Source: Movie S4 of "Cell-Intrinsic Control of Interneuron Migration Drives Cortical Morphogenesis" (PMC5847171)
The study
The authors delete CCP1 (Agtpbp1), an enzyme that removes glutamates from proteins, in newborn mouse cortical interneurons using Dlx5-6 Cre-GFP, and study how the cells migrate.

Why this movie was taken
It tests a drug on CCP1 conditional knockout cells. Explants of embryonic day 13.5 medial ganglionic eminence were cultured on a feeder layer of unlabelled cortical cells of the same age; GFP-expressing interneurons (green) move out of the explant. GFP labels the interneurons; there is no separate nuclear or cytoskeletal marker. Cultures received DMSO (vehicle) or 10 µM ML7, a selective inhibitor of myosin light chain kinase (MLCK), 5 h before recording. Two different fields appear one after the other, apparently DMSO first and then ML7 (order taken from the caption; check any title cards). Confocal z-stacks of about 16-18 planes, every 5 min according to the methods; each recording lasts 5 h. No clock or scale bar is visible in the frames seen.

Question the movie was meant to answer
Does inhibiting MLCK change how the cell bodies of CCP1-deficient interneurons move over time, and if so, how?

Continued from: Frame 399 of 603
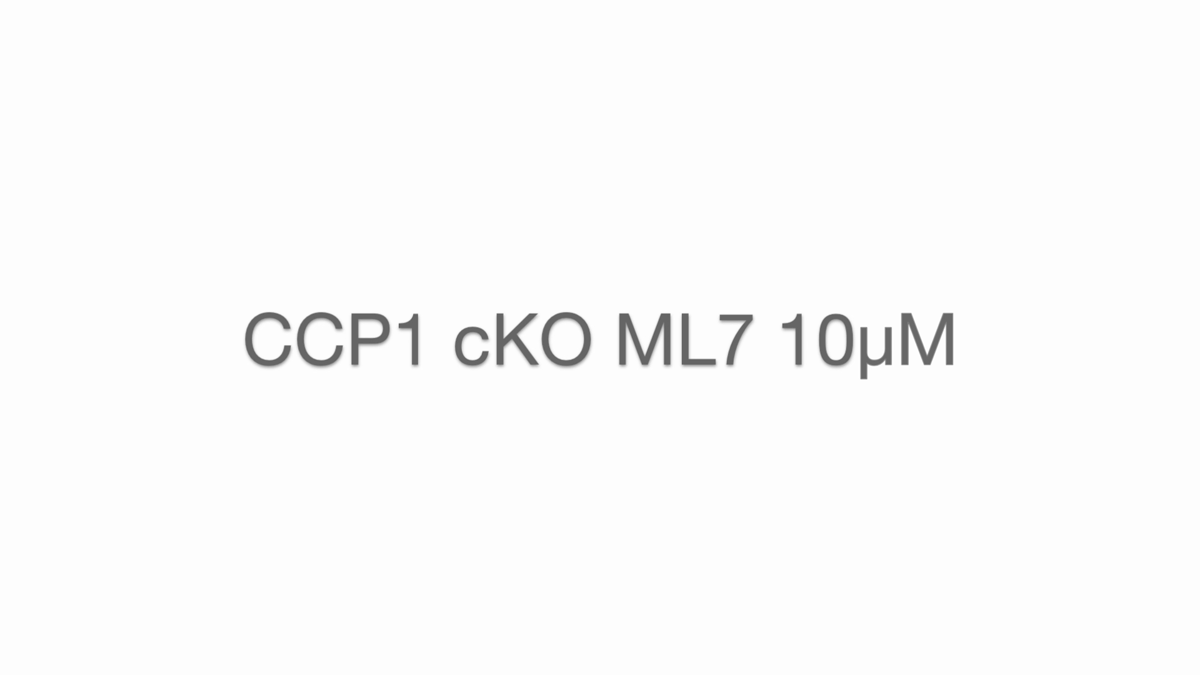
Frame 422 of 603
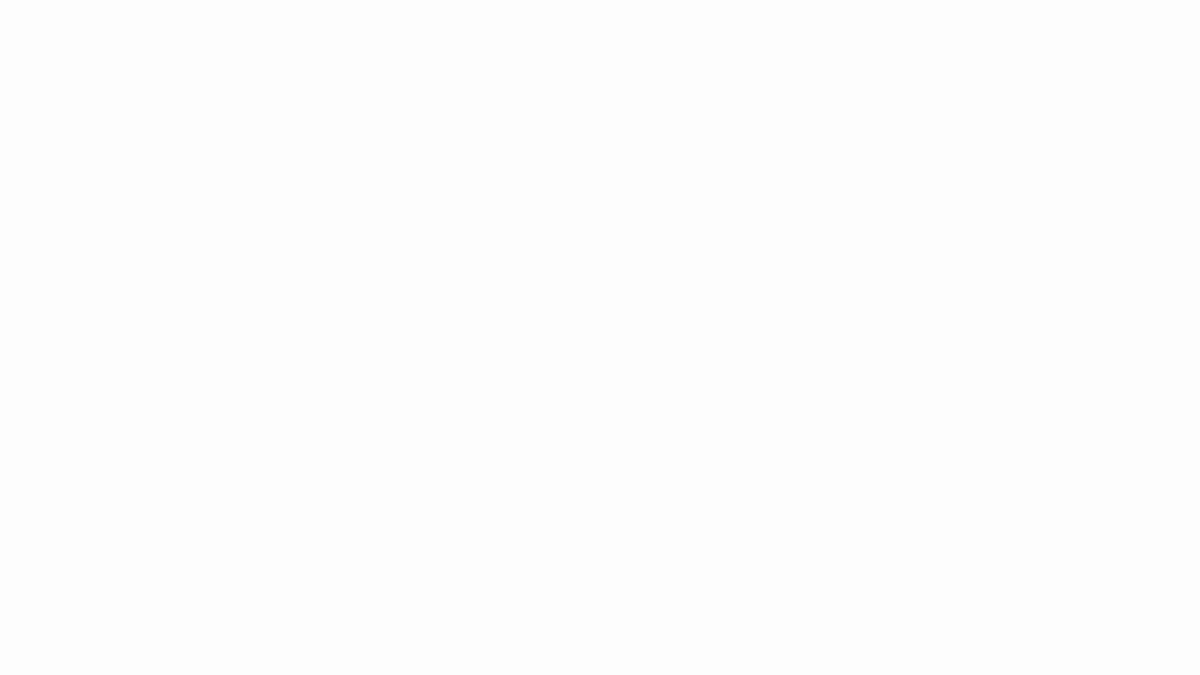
The ML7-treated interneurons are still out of view: the title card has cleared to a blank transition, so no soma or process can be followed, and this interval neither supports nor weakens any prediction about MLCK inhibition. The gap is a break between recordings, not a pause or loss of cells, and the next field should open on cells already held in the drug for about 5 h.

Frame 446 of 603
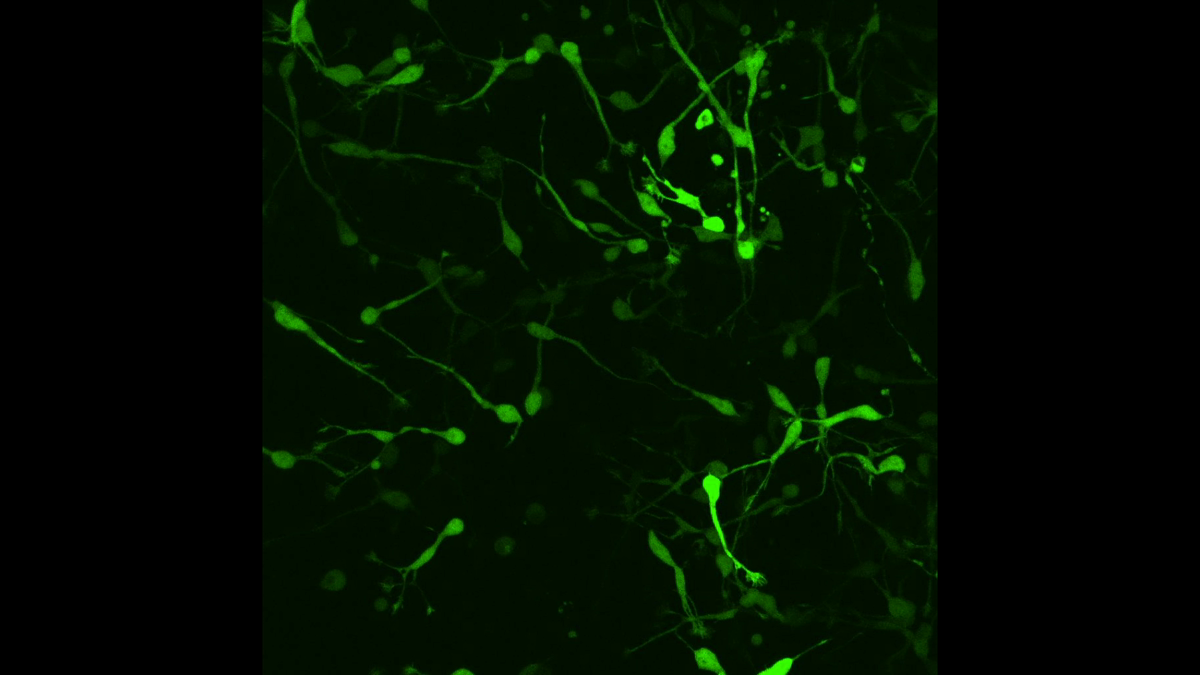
The ML7-treated interneurons still translocate their somata in steps, so inhibiting MLCK has not abolished nuclear movement. In the brightest cell at lower centre, the soma waits behind a narrow neck while a swelling sits in the process ahead and the tip extends. It then stretches, jumps toward the swelling and rounds again, advancing only a little more. Residual myosin activity, another kinase or microtubule pulling could power this step.

Above it, a second soma elongates and slides up to its branch point, then pauses while one long process dominates ahead. A nearby bright cell does the opposite: its long leading process collapses into a short, splayed one while its soma hardly moves. That long wait would fit weakened contraction, but control cells also paused for long periods, so it does not yet show a drug effect. The beaded fibre and round fragments suggest some cells are degenerating, for reasons this field cannot reveal.

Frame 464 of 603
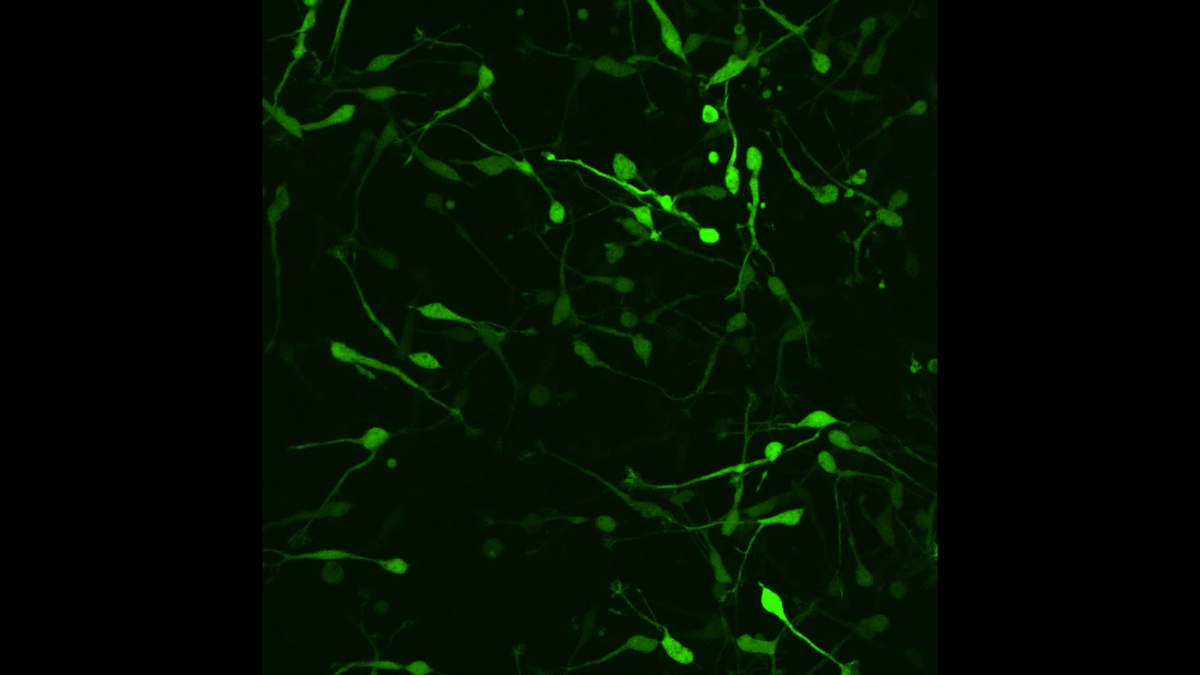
The ML7-treated interneurons alternate waiting and stepping, and their leading processes remodel freely while the somata wait. The brightest cell shows the full sequence again: its soma slides, slows and rounds while the tip keeps extending. A narrow neck then separates it from a swelling ahead, and the soma jumps into that swelling with a pointed rear. The forked cell at lower left holds its soma still as its splayed process becomes one long, straight process, then moves forward quickly. Another soma nearby reaches its fork and stops with both arms intact.

The stalled bright cell right of centre regrows a long process from its collapsed one, and a swelling sits in it, yet its soma hardly moves. In this one cell, protrusion and swelling are uncoupled from soma advance, as a weakened rear squeeze could produce. One control cell also held behind a swelling, however, and other treated somata still jump, so this wait cannot be put down to the drug. Longer pauses under ML7 remain a possibility that needs measuring.

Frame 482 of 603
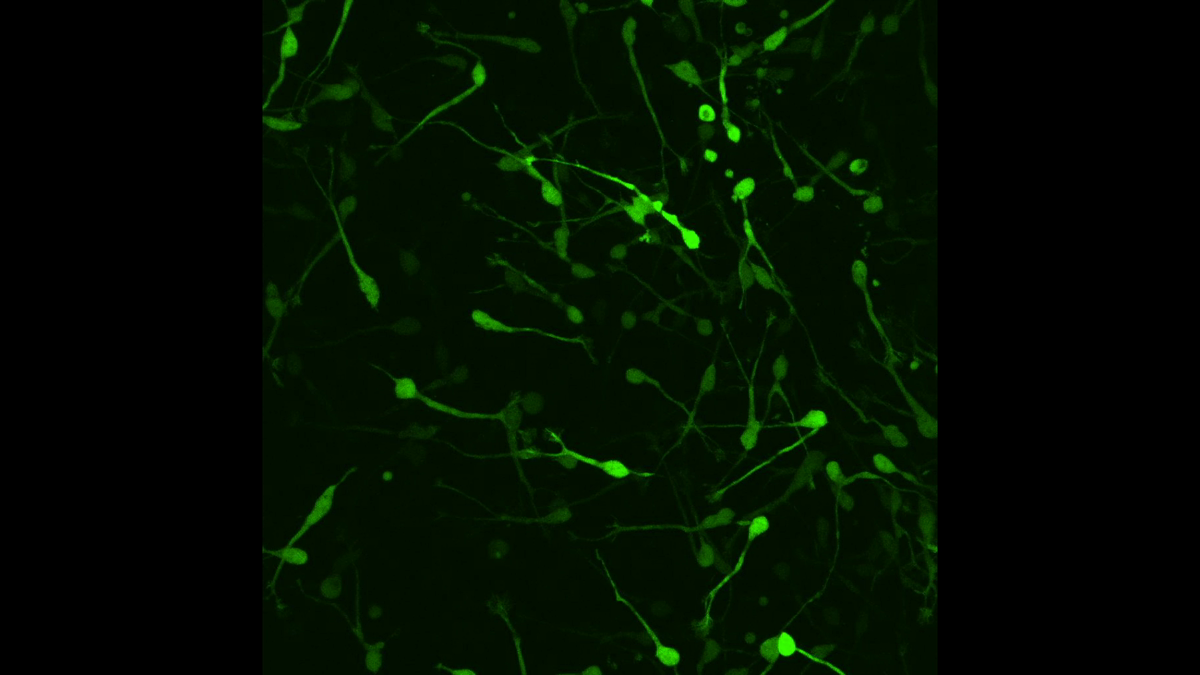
The ML7-treated interneurons can still make long runs, so residual MLCK activity, other myosin regulators or microtubule pulling can power repeated soma advance. The bright cell below right of centre shows this best: its soma stretches into a spindle, slides along the process and rounds up, then elongates again and travels further, leaving a thin fibre behind as its splayed front opens into a fork.

The forked cell at lower left first loses one branch while its soma barely moves, then stretches into the surviving branch. Branch selection before translocation, seen in the control field, therefore survives the drug.

The stalled bright cell stays rounded behind its swelling for most of the interval; its soma then tapers and the neck ahead thickens, with little net advance. It may be starting a step, which weakens the idea that its nucleus was simply stuck. ML7 may still lengthen pauses or change speed, but these varied cells show no uniform block.

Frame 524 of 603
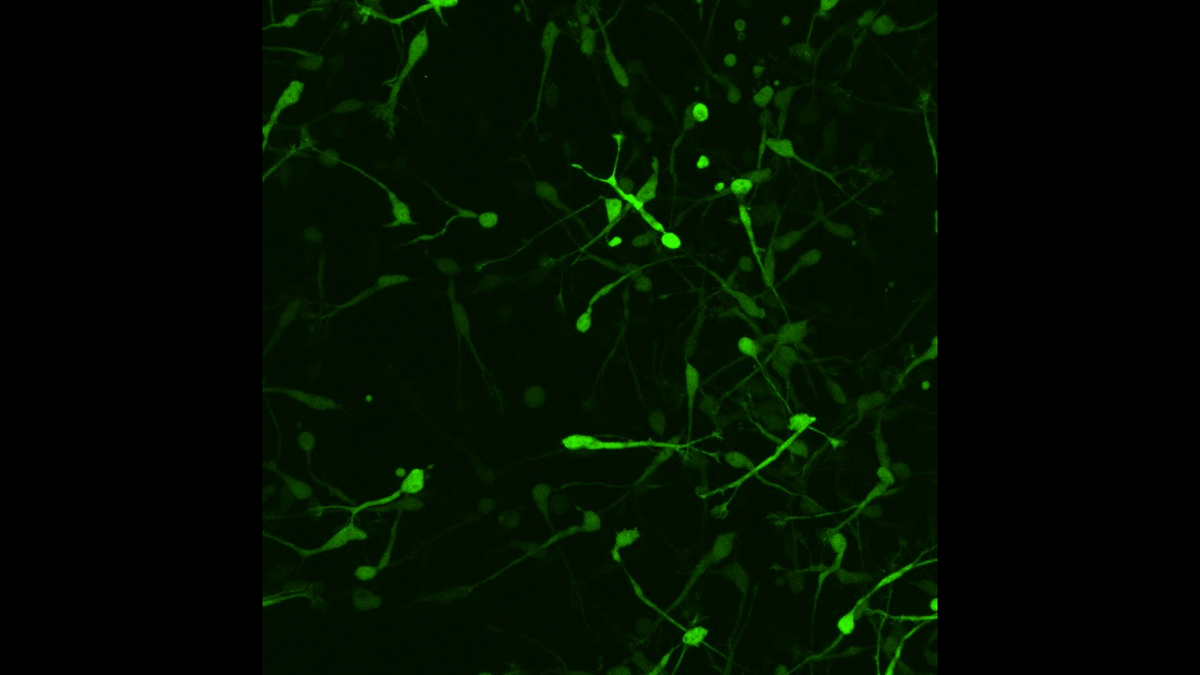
The ML7-treated interneurons now separate into active steppers and long waiters. The central cell gives the clearest step: its soma rounds and waits behind a narrow neck and a swelling while the front forks. The soma then lengthens and jumps into that swelling as the upper arm takes over, rounds again and creeps on. Swelling, branch choice and translocation thus remain coupled with MLCK inhibited.

Below, two cells migrating toward each other appear to pass and continue along their own leading processes, so contact does not stop them, although overlapping somata leave their identities slightly uncertain.

The stalled bright cell did not start the step I suggested: its soma only creeps while its long process shortens into a broad fork. Another soma at right barely moves behind its long process, and a lower cell runs forward, then pauses. Weakened contraction could prolong such waits, but control cells paused too, so the drug's effect on timing still needs measuring.

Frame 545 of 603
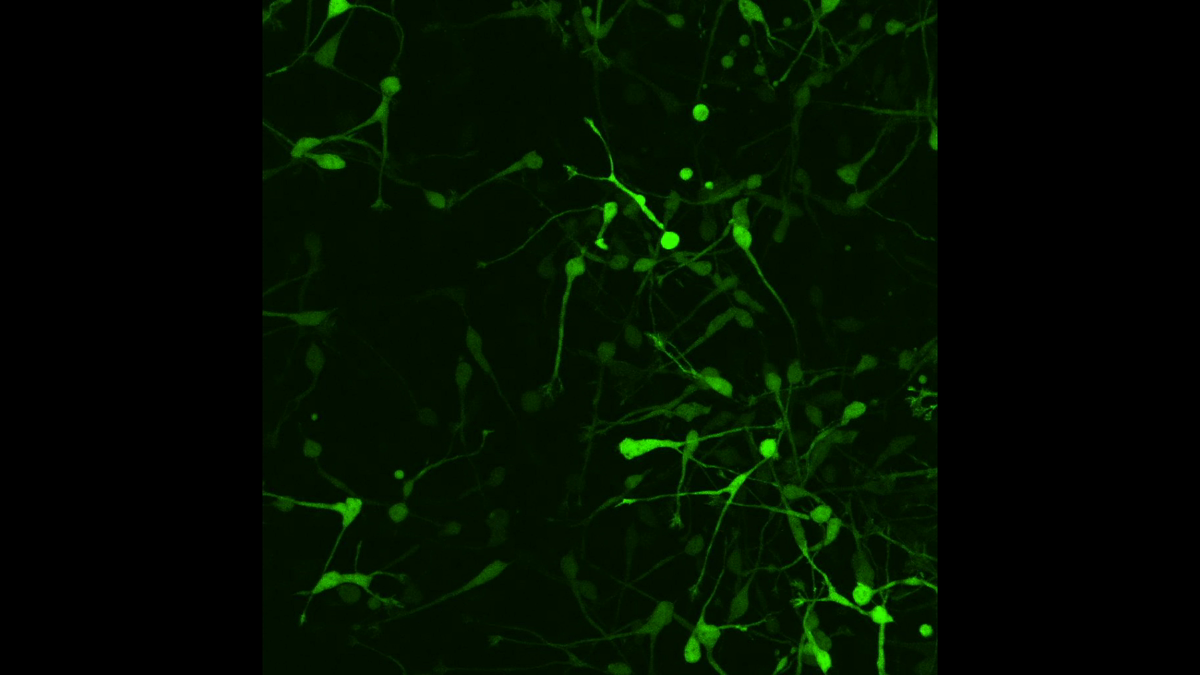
Several ML7-treated interneurons end long waits with abrupt steps, so the weakened-contraction idea cannot mean that waiting somata are permanently blocked. The soma to the right of the persistently stalled bright cell stays put for most of the interval, then jumps down its long process. The cell at lower left likewise creeps before moving quickly to its branch point.

The bright cell right of centre makes a short advance as its soma stretches, then rounds. A narrow neck opens behind the swelling, which moves on to the fork while both arms lengthen. Its centrosome and Golgi have probably advanced without the nucleus yet following. Its bright neighbour instead moves as a spindle, more gradually, and later becomes blunt as its rear tail disappears.

The stalled cell keeps its soma almost fixed while its forked arms retract and regrow, so active protrusion still does not guarantee translocation. Reduced rear contraction could contribute, but poor health or loss of traction could also hold this one soma back.

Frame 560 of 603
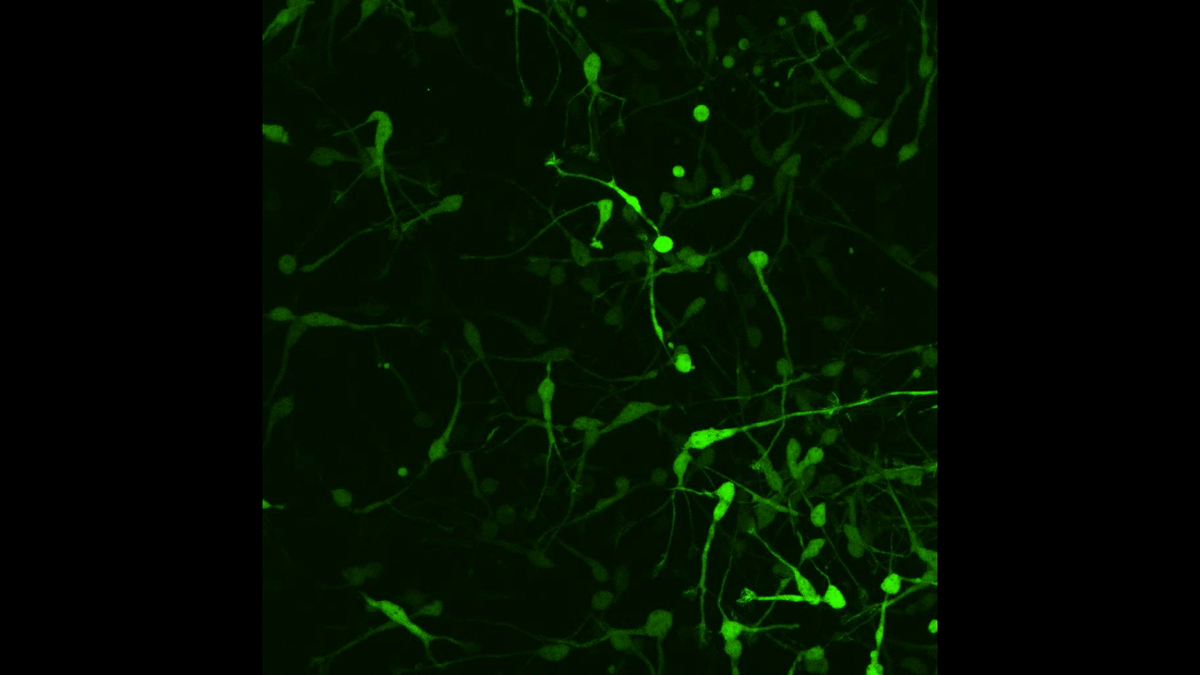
The ML7-treated interneurons still complete the full step. In the bright cell right of centre, the soma now jumps into the swelling at the fork, so its nucleus was delayed rather than blocked. It rounds there with both arms intact, then bends into the lower arm as the other thins, with a new swelling ahead. Here the choice of branch follows soma arrival.

Its bright neighbour advances more gradually, its splayed tip moving forward roughly in step with the soma until it meets a forked process growing in from a cell beyond the right edge. Tip growth and nuclear advance therefore stay matched in this cell. Left of centre, another soma makes a long run down its straight process and a branched front opens ahead.

The stalled cell's upper arm shortens to a stub and disappears, leaving one leading process, yet its soma barely moves. Branch selection therefore does not by itself trigger translocation. Weakened rear contraction might explain that wait, but neighbours in the same drug step readily, so a cell-specific cause remains equally possible.

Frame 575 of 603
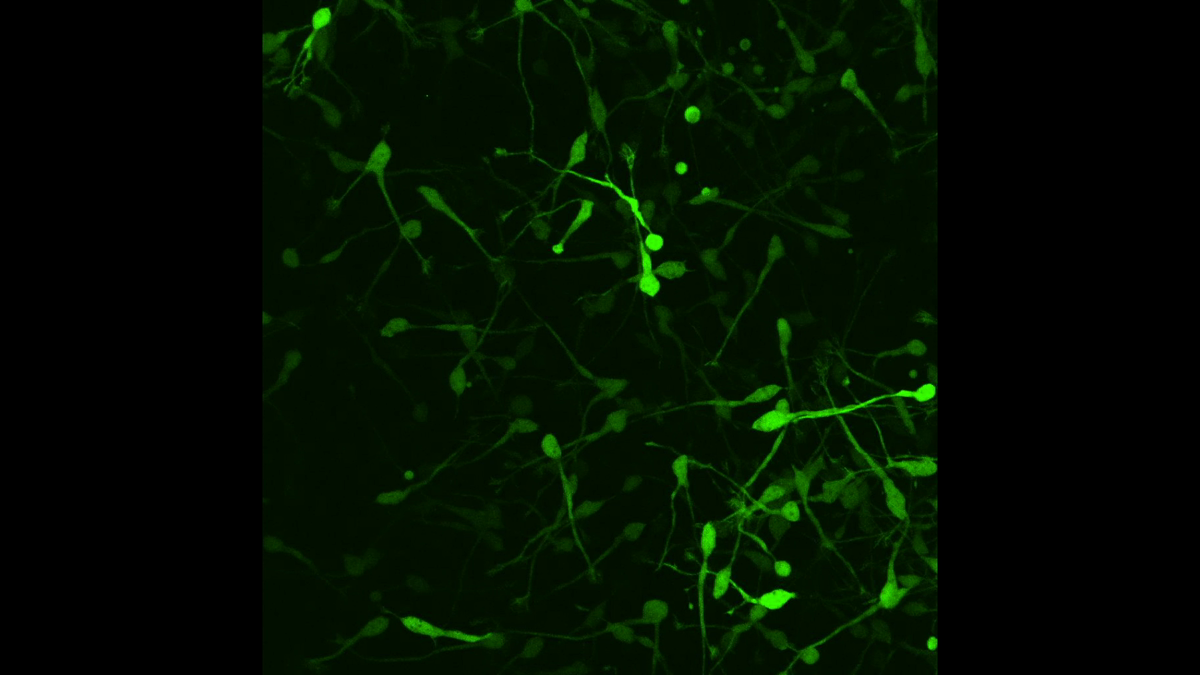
The ML7-treated interneurons still repeat whole steps. A bright soma below the persistently stalled cell enters the swelling ahead, waits, then stretches and moves quickly toward that cell, where it pauses again. The cell that was bending into the lower arm finishes its step, loses the rival arm, rounds and waits, then elongates down the surviving process. A bright cell at lower right likewise waits before moving into its process, while a soma above right of centre slides down its long process more gradually. MLCK inhibition therefore leaves both quick steps and smoother advance possible here.

The stalled soma stays round and almost fixed while its process lengthens. A new splayed branch then appears above it, but may belong to the climbing cell.

A bright soma enters at the right edge, following the process that had grown in to meet the gradual mover, so the two bright cells now face each other along overlapping processes.

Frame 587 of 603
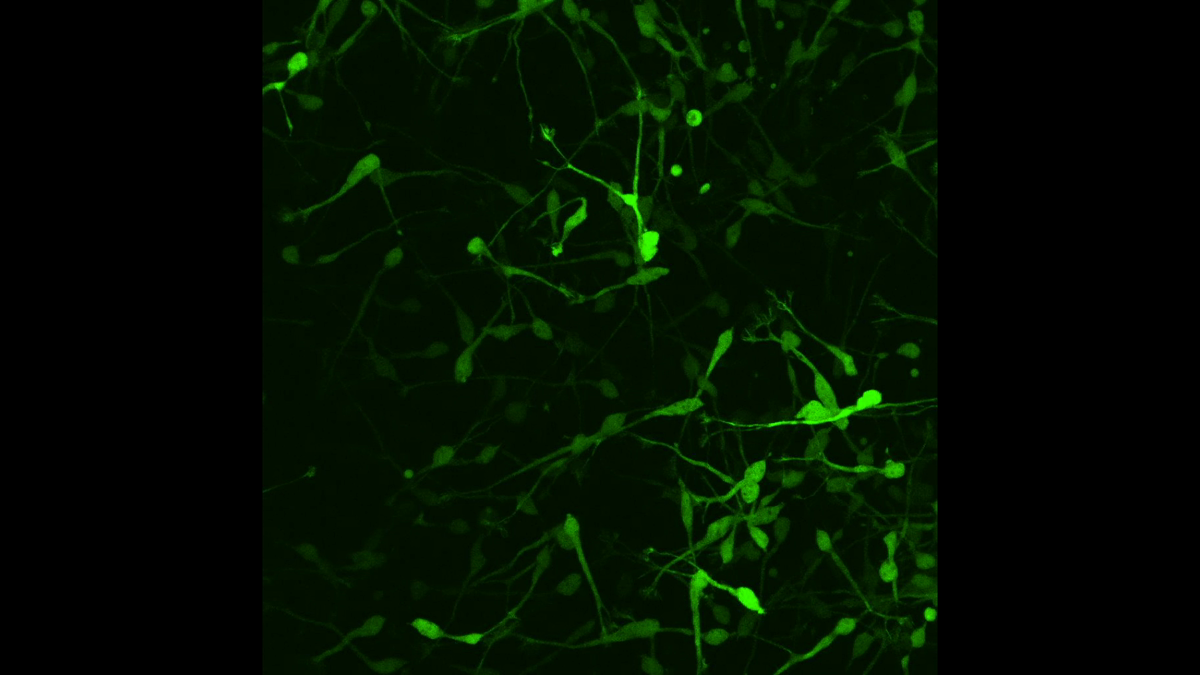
The ML7-treated interneurons keep stepping almost to the end of the recording. The cell at right with the long upward process shows it best: its soma jumps along that process, holds nearly still, then jumps again as a spindle, reaching the bright pair. Rapid translocation with short waits therefore remains possible with MLCK inhibited, perhaps through residual myosin activity or microtubule pulling. A dimmer soma above right of centre slides more evenly, while the bright cell at lower left holds its soma behind a neck and swelling.

The newcomer's leading process grows past its bright neighbour as its soma follows, while the neighbour's soma advances the opposite way, so meeting head-on stops neither at first.

The climbing soma reaches the stalled one and overlaps it. The upward branch lengthens while the left one shortens and forks, so the front is still being remodelled, though which cell owns each branch is unclear. The lower bright cell waits as its tail shrinks, then steps forward. Timing differences from control still need measuring.

